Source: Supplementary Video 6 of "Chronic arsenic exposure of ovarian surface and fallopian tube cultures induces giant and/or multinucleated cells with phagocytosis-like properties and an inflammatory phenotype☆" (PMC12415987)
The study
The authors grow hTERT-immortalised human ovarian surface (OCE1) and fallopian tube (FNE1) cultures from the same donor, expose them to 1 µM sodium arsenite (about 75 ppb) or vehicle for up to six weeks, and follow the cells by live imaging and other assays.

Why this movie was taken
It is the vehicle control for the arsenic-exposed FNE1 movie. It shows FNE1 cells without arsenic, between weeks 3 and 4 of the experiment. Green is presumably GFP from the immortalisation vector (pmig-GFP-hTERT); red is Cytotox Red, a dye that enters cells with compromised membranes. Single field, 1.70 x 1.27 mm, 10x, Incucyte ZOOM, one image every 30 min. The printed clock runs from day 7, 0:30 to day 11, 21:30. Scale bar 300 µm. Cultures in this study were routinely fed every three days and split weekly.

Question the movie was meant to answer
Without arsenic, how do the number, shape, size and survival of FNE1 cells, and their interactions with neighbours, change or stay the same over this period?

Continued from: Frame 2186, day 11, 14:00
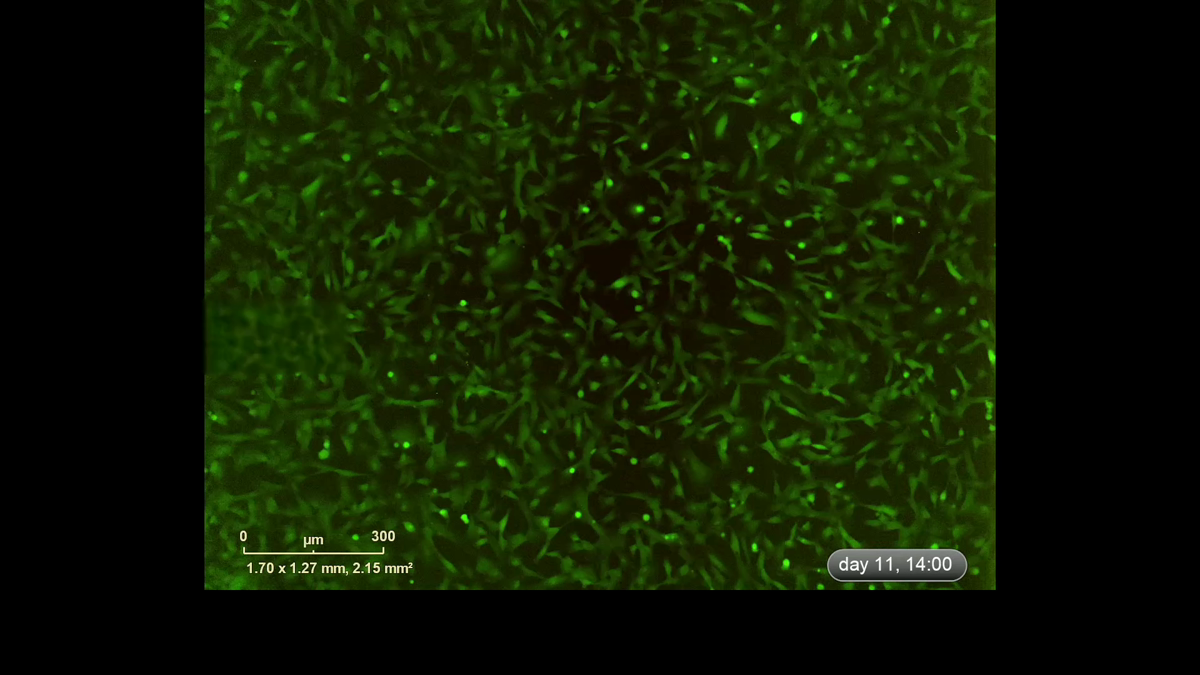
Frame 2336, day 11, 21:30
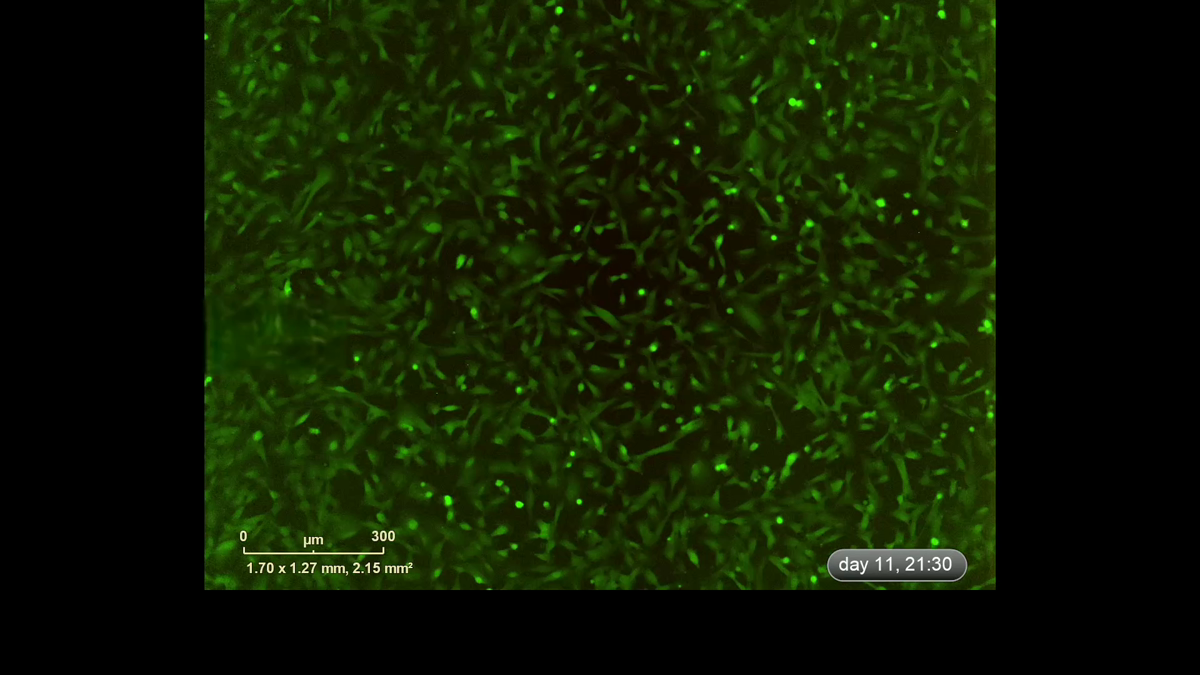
The FNE1 cells end the movie still migrating, though more slowly than on day 9, remodelling adhesion and probably dividing, with no clear density gain in 7.5 h but more bright round cells late. Near the right edge, a compact body becomes a large sphere by 16:30, tapers by 19:00 and is a lobed cluster by 20:30–21:30. Failed respreading, clumping and blebbing are all possible. The round body in the upper right alternates between lobed and single until it becomes two adjoining bodies at 21:30. After about 47 h, a parting clump is likelier than cytokinesis.

The large cell right of centre barely moves now and dims as if flattening, while a broad, ragged-edged cell or tight bundle spreads below it. Left of centre, the lower of the two large flat cells stays put until at least 19:00, then fades, while the upper one, apparently the broad oval cell present since the start, contracts to a bright core without visible division.

Overall, cell number roughly doubles by about 10:00 on day 10 and then stays level for some 36 h. Cells become shorter and more multipolar, yet contacts stay transient and no sheet forms. Cytotox Red-positive cells remain rare, although washed-away dead cells would be missed.

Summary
FNE1 cells are immortalised oviduct epithelial cells, but here they behave as motile individuals. They crawl, probably by protruding at one end and releasing the other, and their contacts form and break within hours. At day 7, 0:30, they are sparse, mostly spindle-shaped or branched. Their number then roughly doubles, rising fairly steadily through day 9, 8:30, more slowly to about day 10, 10:00, and hardly at all over the last 36 h, when they cover about half the field. From day 10 they also rearrange more slowly from one half hour to the next.

Bright round cells increase several-fold. Most new ones lose their round form within an hour or so on day 7, as expected of mitosis, but from day 9 a growing share persists for many hours. Temporary swirls, rings and aligned spindles come and go, including at day 9, 19:00, and day 10, 21:00–22:00. Gaps remain and no cohesive sheet forms. Cytotox Red marks one or two objects early and no clear cell later, so detected membrane rupture stays rare.

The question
The movie answers partly. Without arsenic, cell number rises about twofold between day 7, 0:30 and day 10, 10:00, then levels off; dim cells are missed, overlapping cells merge, and migration could contribute. Shape shifts from long spindles toward shorter, multipolar cells: typical length-to-width ratio falls from about 1.9 to 1.6, while typical spread area changes little, and a few large cells persist. Neighbours meet more often, but contacts remain temporary, as the frames at day 10, 1:00 and 14:00 support. Survival appears high by Cytotox Red, but detached dead cells would be missed. In the arsenic movie of the same line, by contrast, the field stays sparse and tens of objects take up the dye. With one field per condition, this cannot show how variable the difference is.

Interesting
1. Some round bodies persist for hours without clear dye uptake, one in the upper right apparently for about 47 h and another above the centre for about 37 h. On days 10 and 11, more than half of the round bodies present belong to such long-lived ones (four hours or more). They are probably weakly attached cells or clumps, though mitotic delay is possible for some. Persistence is fairly certain, identity is not. A live DNA dye, caspase reporter and wash-off test would separate these.

2. A few large cells differ from the rest. One broad oval cell can apparently be followed from the first frame for about 66 h, and probably to the end, without dividing; it contracts to a sphere at day 7, 10:00 and flattens again. Another, right of centre, switches between extended and compact shapes (day 10, 9:00–14:00). They could be polyploid or senescent, and they occur without arsenic. Confidence is moderate for the behaviour and low for the cause. Nuclear imaging, a cell-cycle reporter and β-galactosidase staining would test this.

3. Growth stops while gaps and brief rounding events remain. Cycling may slow, some rounding may not be division, or loose cells may be lost unseen; crowding or spent medium could contribute. The plateau is clear, the cause a guess. EdU labelling, counts of floating cells and a medium change would separate these.

4. Contacts stay transient as density rises, suggesting weak junctions and perhaps a partly mesenchymal state. The behaviour is clear, the cause a guess. Staining for E-cadherin, ZO-1, vimentin and PAX8, and raising calcium or density, could test it.

